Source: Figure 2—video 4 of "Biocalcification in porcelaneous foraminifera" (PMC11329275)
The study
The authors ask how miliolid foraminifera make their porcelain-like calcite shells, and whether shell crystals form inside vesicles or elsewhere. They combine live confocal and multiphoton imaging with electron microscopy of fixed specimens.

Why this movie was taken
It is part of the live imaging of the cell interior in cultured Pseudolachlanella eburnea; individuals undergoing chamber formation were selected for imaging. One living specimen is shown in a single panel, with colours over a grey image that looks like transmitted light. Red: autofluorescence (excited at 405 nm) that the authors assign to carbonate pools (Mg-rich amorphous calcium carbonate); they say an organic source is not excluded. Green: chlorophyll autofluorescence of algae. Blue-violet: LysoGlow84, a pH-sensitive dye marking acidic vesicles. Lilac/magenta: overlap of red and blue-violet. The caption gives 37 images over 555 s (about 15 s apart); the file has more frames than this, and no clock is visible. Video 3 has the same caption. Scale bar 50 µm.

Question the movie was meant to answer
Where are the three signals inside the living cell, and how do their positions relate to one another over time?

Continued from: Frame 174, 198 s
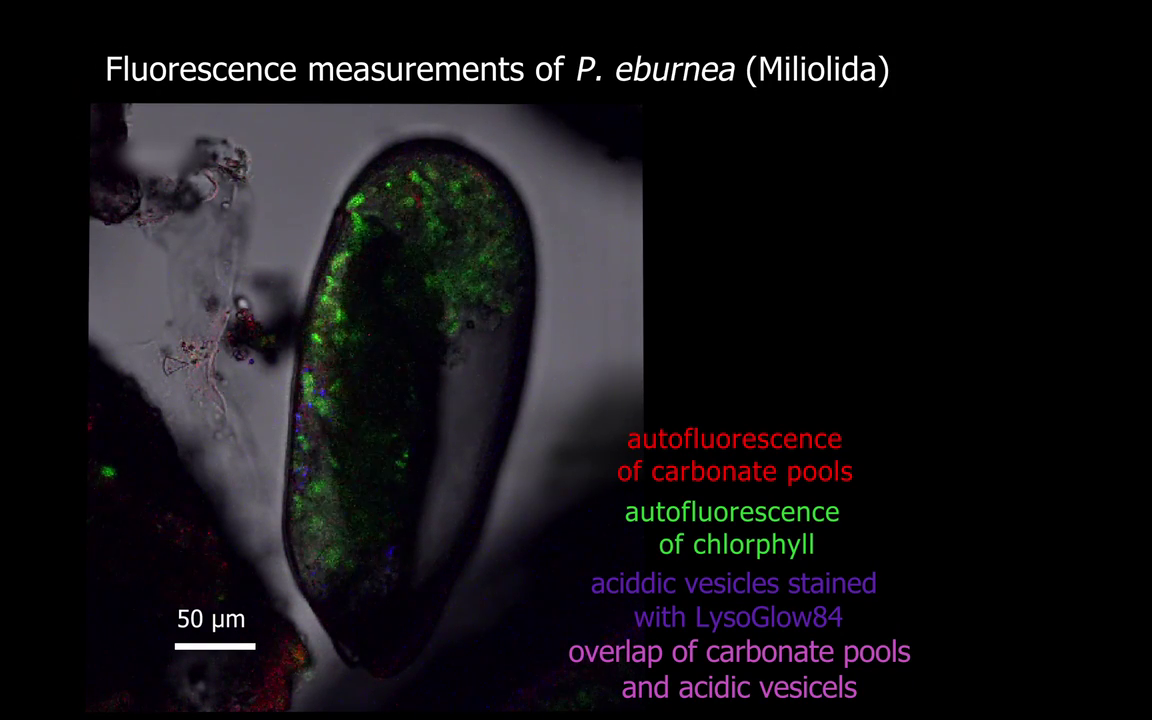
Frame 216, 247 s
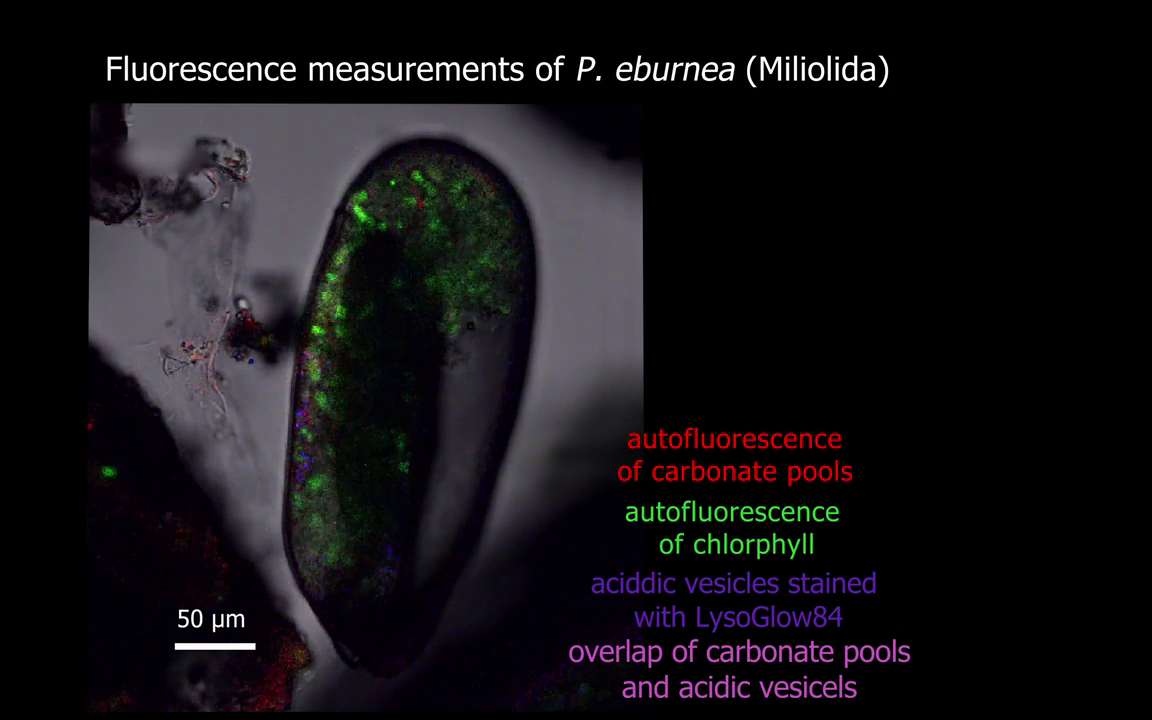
The flank cytoplasm has lost most of its shared drift toward the rounded end. Mid-flank and upper-flank algae each advance only about 3–5 µm, mainly early on, and the link to the shoulder algae thins to a narrow gap instead of consolidating. The flow is therefore probably intermittent, although movement out of the thin optical section could hide some of it. The granular lobe stays in the clear chamber without its carbonate-assigned signal, and the rest of the edge has not moved.

Carbonate-assigned and LysoGlow84 signals overlap on the core side of the mid-flank algae around 206–222 s, then most clearly along the outer wall by 239–247 s, where weaker overlap was already present. On the core side, a compact spot loses its carbonate-assigned signal by 226 s while acidic signal remains in place. Vesicles therefore need not have crossed from one side to the other; carbonate loss from an acidic vesicle or separation of a close pair would explain the core-side change. The wall vesicles persist and slowly gain carbonate-assigned signal.

The rounded-end streak stays carbonate-positive without obvious acidity.

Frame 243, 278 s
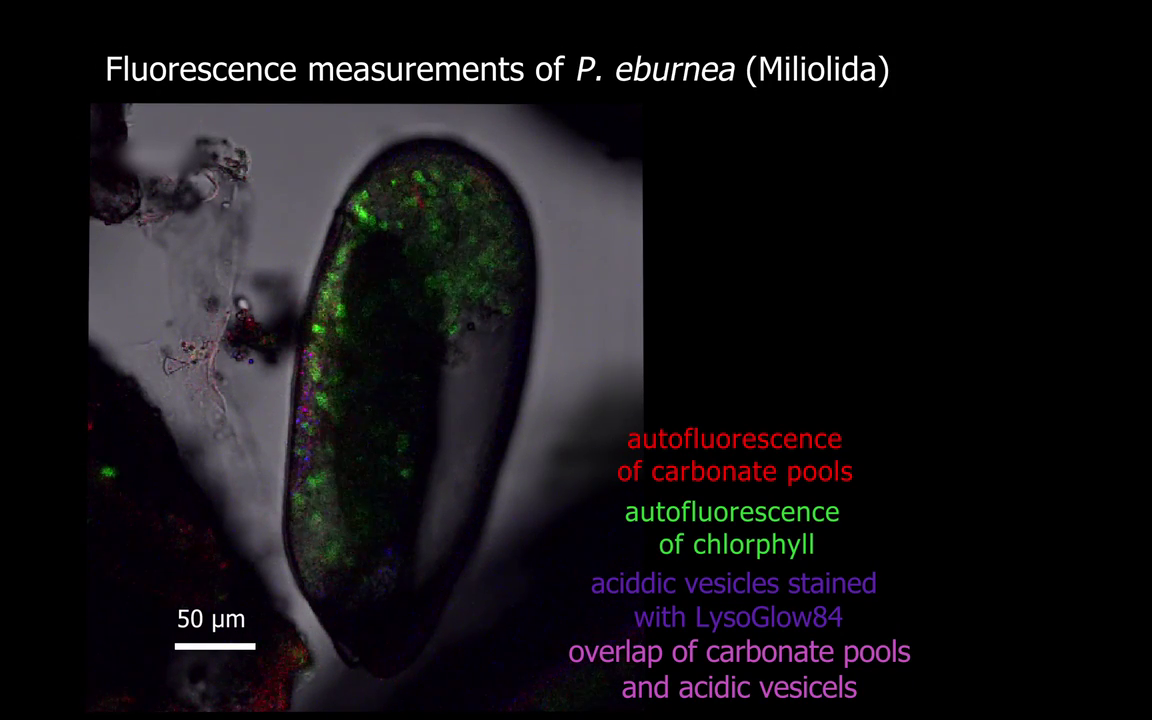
The flank cytoplasm now holds its algae almost still while carbonate-assigned signal builds at the vesicles along the outer wall. The mid-flank algal clumps and those beside the core stay within a few micrometres of their places, so the drift toward the rounded end has essentially paused, at least in this optical plane.

Most LysoGlow84-positive vesicles at the wall move less than 2 µm, and at these standing sites carbonate-assigned signal rises by more than half, reaching down into a stretch where acidic signal was mostly alone at 247 s. By 278 s nearly all the acidic spots on the flank carry some of it. Carbonate signal in the debris outside does not rise, so this is not a display change. The acidic vesicles are probably gaining carbonate or docking with carbonate-bearing vesicles from just outside the plane; arrival along the flank is unlikely, because neither spots nor algae are travelling. No fusion is visible, and crowded neighbours could still look like one vesicle.

The rounded-end streak remains carbonate-positive without obvious acidity, and the granular lobe and the edge facing the clear chamber do not advance.

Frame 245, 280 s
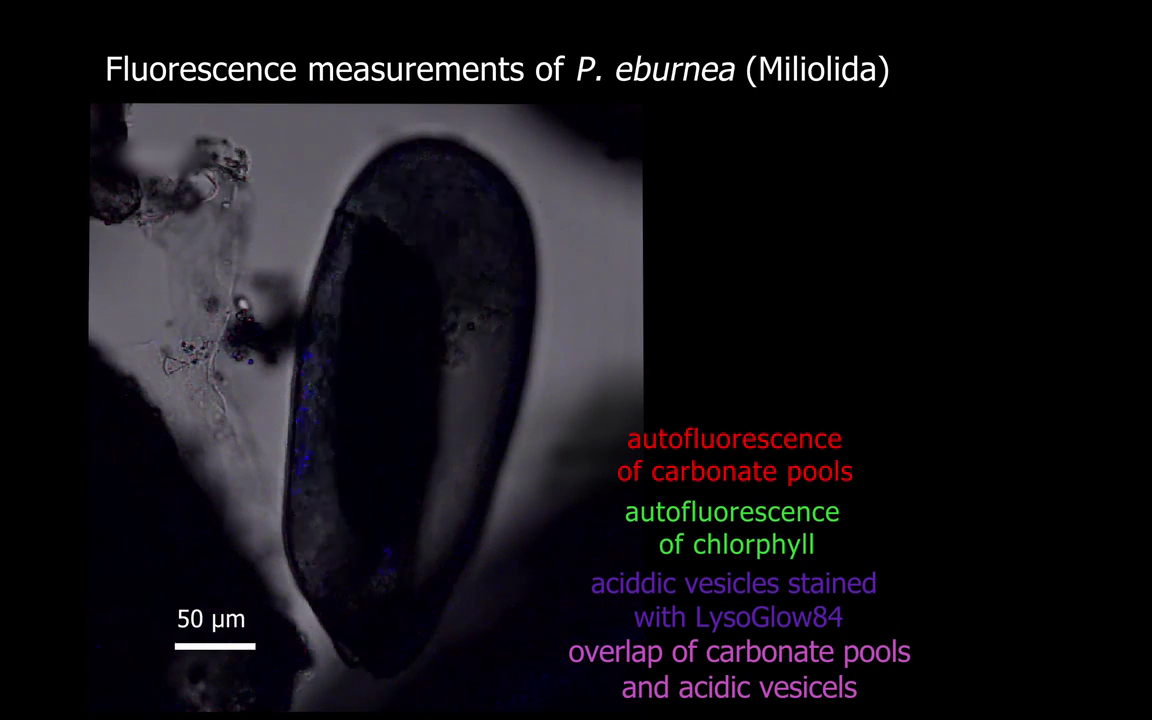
The cell has not emptied of algae or carbonate. Chlorophyll and nearly all carbonate-assigned signal disappear together, inside the shell and in the outside material, while the granular cytoplasm bordering the clear chamber, including its lobe, stays where it was. As at 37 s, this is most simply a switch to LysoGlow84 alone.

The acidic vesicles form a broken row along the outer flank at mid-length and a small group near the narrow end, with almost none in the alga-rich rounded end. They sit at the same sites as at 37 s, so this is probably the same picture shown again and not independent evidence of a maintained acidic zone. It does agree with the idea that most algae are not in strongly acidic compartments, unless the dye enters poorly there. Several spots lie where overlap had just built up, so real acidic signal contributed to it. Without the carbonate channel, this view cannot say whether both signals share a vesicle.

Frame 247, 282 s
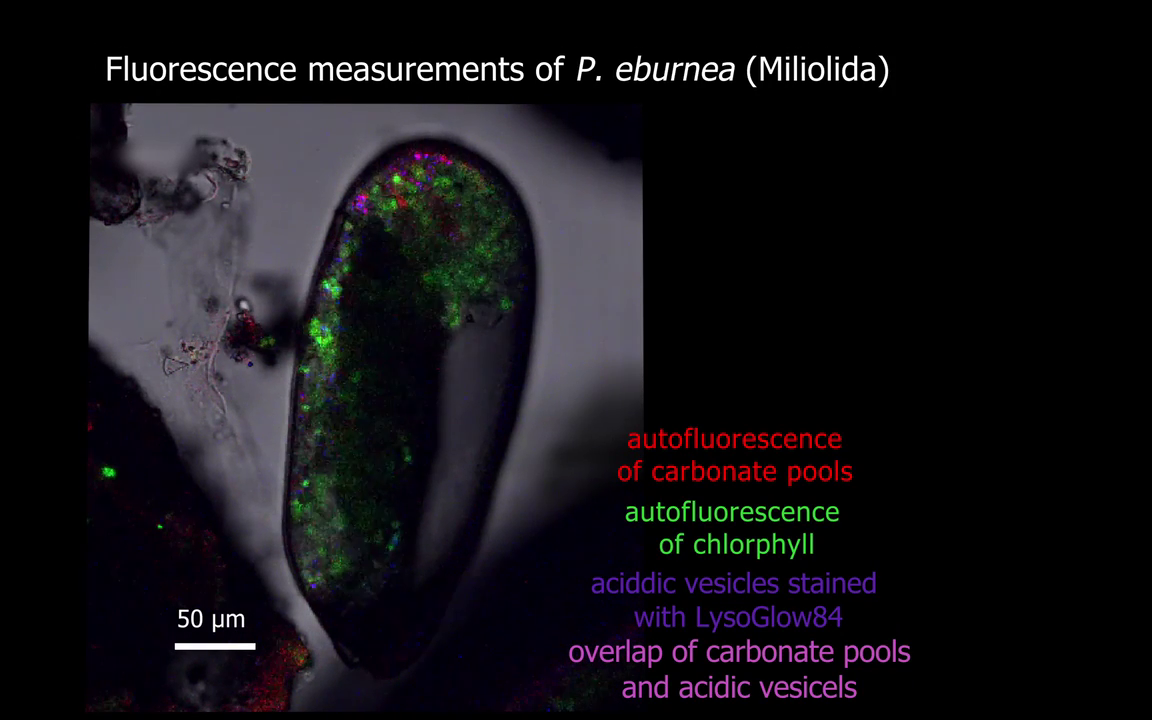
The cell again shows carbonate-assigned and LysoGlow84 signals together at the shoulder of the rounded end and in spots just inside its shell rim, while acidic vesicles along the flank are sparse. The granular lobe in the clear chamber also vanishes at a stroke. This abrupt switch, with chlorophyll returning at once, closely matches the sequence at 37–39 s. The movie is therefore replaying the same images; vesicles regrouping at identical sites and a lobe retracting within a second or two are not credible.

The spatial pattern still holds for this image: many peripheral spots carry both signals, consistent with carbonate-bearing acidic vesicles near the shell wall or with tightly packed neighbours. The deeper streak carries carbonate signal with little acidity, and most algal clumps lack clear LysoGlow84. Apart from the missing lobe, the cytoplasm ends at the same edge of the clear chamber, with no new shell evident.

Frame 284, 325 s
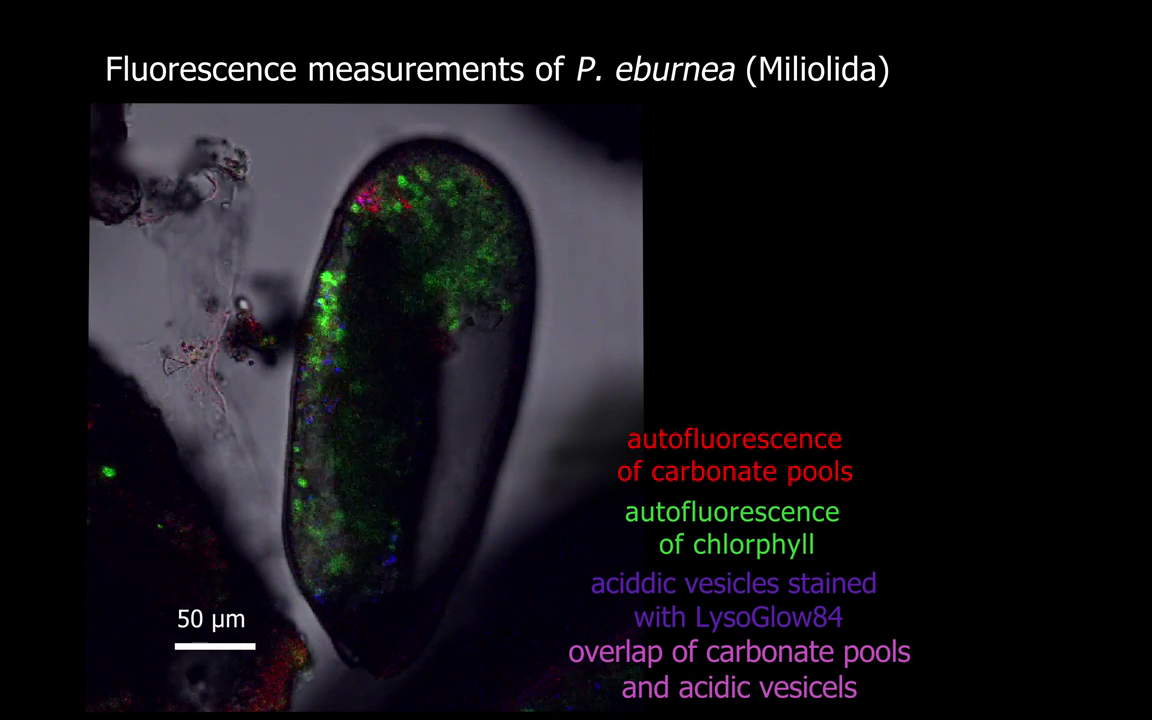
The cell is being shown replaying its earlier behaviour, not repeating it. The row of carbonate-positive, LysoGlow84-positive spots inside the shell rim drops out, the upper-flank algae flow toward the rounded end and pack together, a gap opens below the shoulder, and the carbonate-bearing lobe bulges into the clear chamber beside the core. This matches 39–81 s in order and spacing, so it adds no independent evidence that the cell does this rhythmically.

The second pass confirms two points. The algal train moves about 26–31 µm toward the rounded end, the fastest flow of the recording. The shoulder cluster stays put meanwhile but shifts from mostly mixed carbonate and acidic signal toward more carbonate alone, with a little over half of it still overlapping LysoGlow84. Acidic vesicles may be leaving a carbonate-rich site, or its compartments may be becoming less acidic, which would help stabilise amorphous carbonate. Steady sharpness in the debris outside makes a focus change less likely. The nearby carbonate-assigned streak still lacks obvious acidity, and no new shell is evident.

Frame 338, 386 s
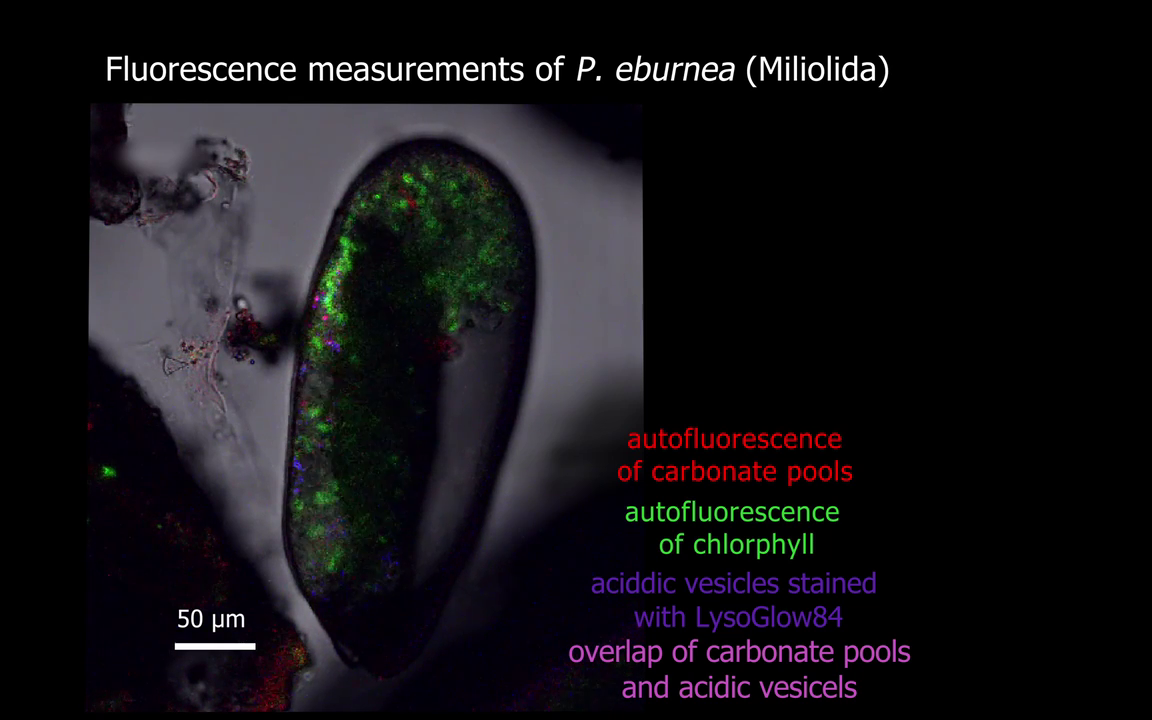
The cell's replay now covers the slower flank flow of 81–143 s, so the events are confirmed but not repeated. The algal train creeps about 20 µm along the core toward the rounded end while algae there move only a few micrometres. If the roughly 243 s replay cycle holds the full 555 s recording, that is only about 0.15 µm/s, half the rate just before and slower than typical foraminiferal pseudopodial transport, yet plausible for cytoskeleton-driven flow in crowded cytoplasm.

The shoulder cluster keeps a steady mixture, a little over half of it overlapping LysoGlow84, until it vanishes between 366 and 373 s. Its earlier shift toward carbonate alone had therefore stopped before the loss. Small algal clumps then occupy much of its site, favouring displacement out of the plane over dissolution, although the whole cluster goes within one image. The nearby carbonate-assigned streak persists without obvious acidity.

Overlapping spots brighten beside the outer wall next to the advancing algae, either vesicles moving into the plane or acidic vesicles gaining carbonate. No path links them to the lost cluster. The lobe beside the clear chamber keeps its size as its carbonate-assigned signal slowly strengthens.

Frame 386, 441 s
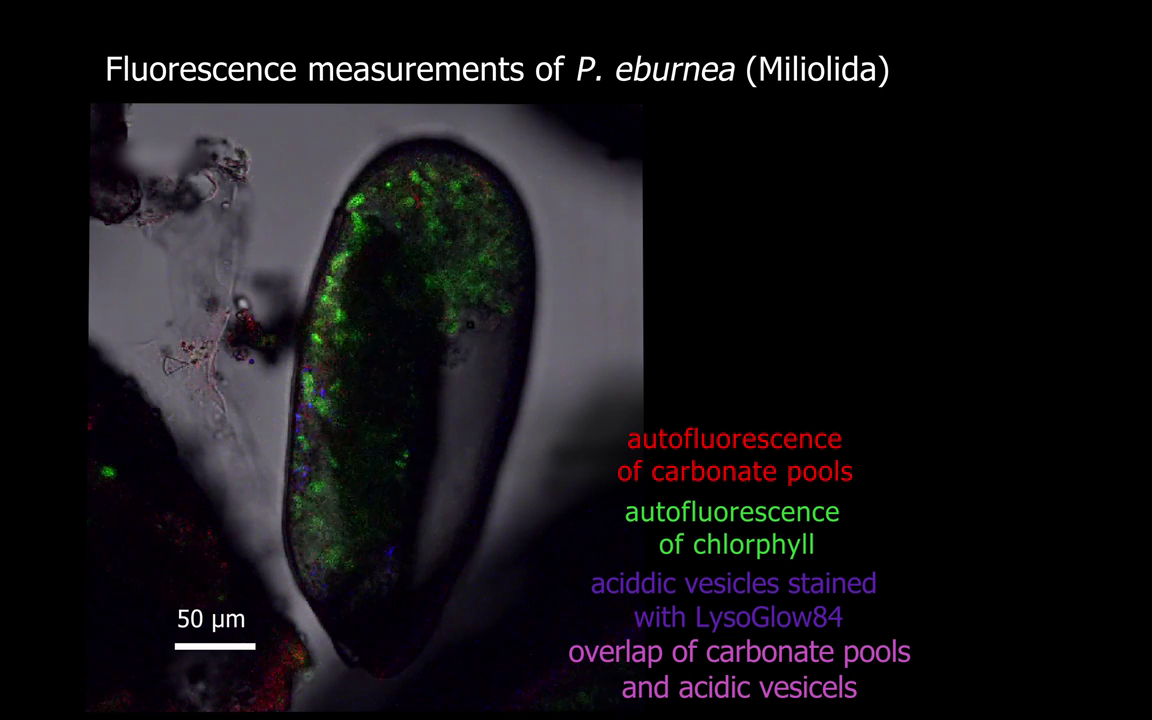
The cell's replay now covers the 143–198 s stretch, so the flank flow is confirmed, not repeated. The algal train beside the core reaches the shoulder by about 405–414 s, and the mid-flank clumps follow by roughly 12–15 µm, while algae in the rounded end shift only a few micrometres.

Between 386 and 420 s, two bright overlapping spots beside the upper-flank algae creep 6–7 µm in the same direction. Carbonate-assigned and LysoGlow84 signals stay together as they move, favouring a shared compartment or attached vesicles over chance crossing.

Those spots and the carbonate-assigned signal of the distant lobe beside the clear chamber are lost in the same image step, between 420 and 427 s. The algae stay continuous, mid-flank overlap remains, the rounded-end streak persists and the debris outside keeps its sharpness, so a focus shift is a poor explanation. The lobe meanwhile changes from a dense, rounded body to loose granules reaching farther into the chamber. Its contents probably dispersed or dissolved as it opened. Whether the flank spots were lost for the same reason, or only at the same time, cannot be decided.

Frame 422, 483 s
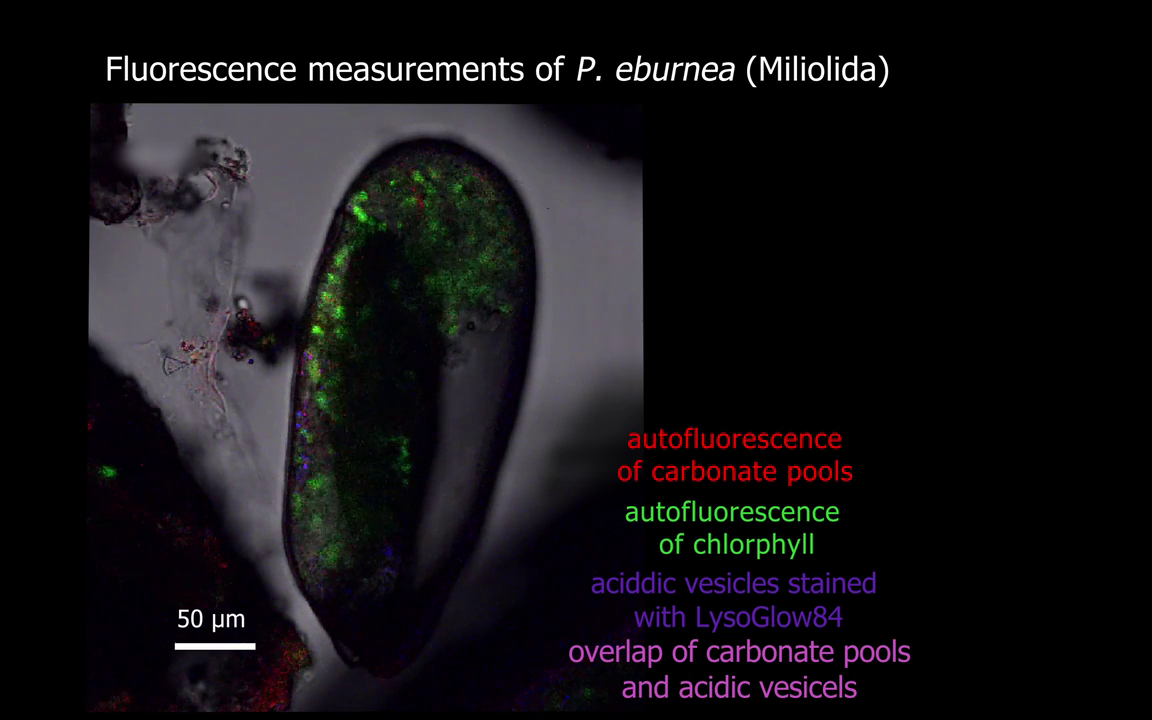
The cell's replay now covers 198–240 s, when the flank flow wanes. The mid-flank algae creep under 10 µm toward the rounded end, mostly early, while the cytoplasmic edge and the granular lobe facing the clear chamber stay put.

Carbonate-assigned and LysoGlow84 signals overlap on the core side of these algae from 448 s, most clearly in one compact spot at 462 s. By 469 s that spot has lost its carbonate-assigned signal, yet acidic signal remains at the same place. One vesicle may have lost its carbonate while staying acidic, or a carbonate-bearing partner may have left an attached acidic vesicle; the whole spot did not simply leave the plane. Weaker overlap already lies along the outer wall before that loss, so nothing need have crossed between the two sites.

Within the dark core, a small algal group lengthens into a thin arc of about 25 µm. These algae probably sit in an older chamber, whose cytoplasm may also be moving, though a focus change could reveal more of them. The carbonate-assigned streak persists without obvious acidity.

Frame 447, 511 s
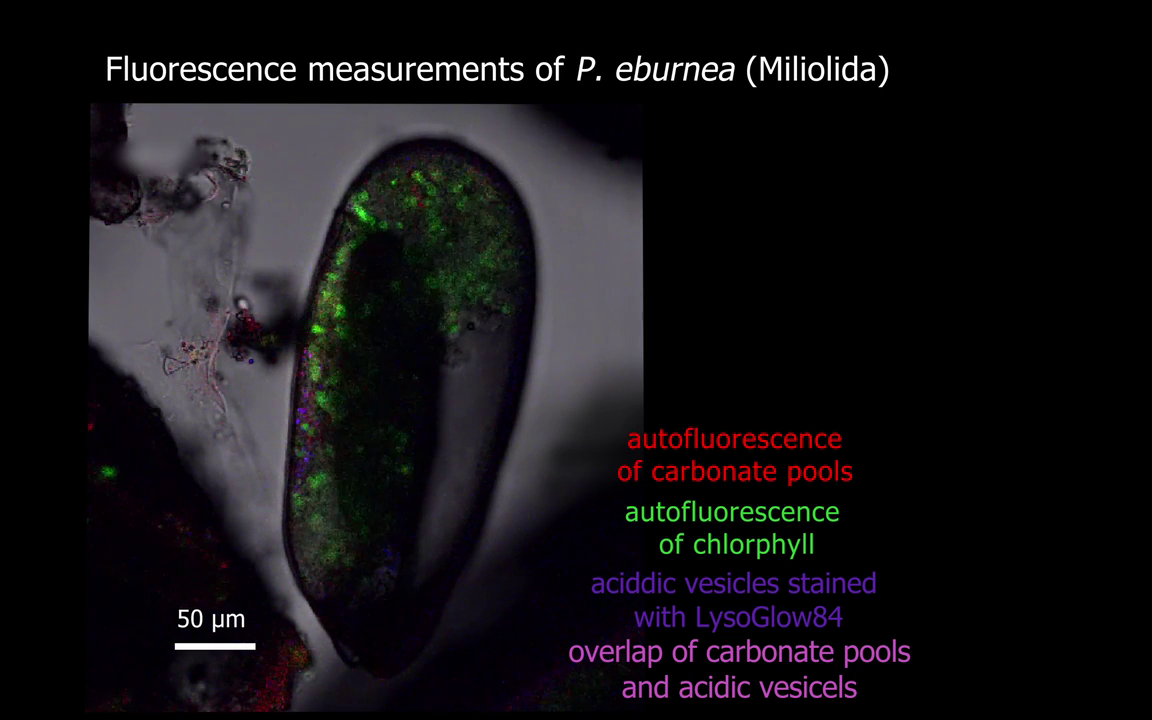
The cell's replay now covers 240–268 s, when algal flow along the flank has paused while carbonate-assigned signal builds at the wall vesicles. The mid-flank and upper-flank algae stay within a few micrometres of their places, and the shoulder clumps, the granular lobe and the edge facing the clear chamber also hold.

Along the outer wall, LysoGlow84-positive vesicles keep their sites to within about 2 µm, while carbonate-assigned signal strengthens at them and extends down the mid-flank. Some signals overlap and others lie side by side, so the wall zone probably holds a mixed vesicle population. Carbonate gain by standing vesicles or docking of neighbours fits better than shuttling along the flank, but new vesicles entering the plane remain possible.

In the dark core, the algal arc breaks up between 487 and 498 s, leaving small, faint clumps. That weakens my 483 s suggestion of moving cytoplasm in an older chamber: the algae probably passed through the optical section or shifted focus, since chlorophyll loss should be slower. The rounded-end streak remains carbonate-positive without obvious acidity.

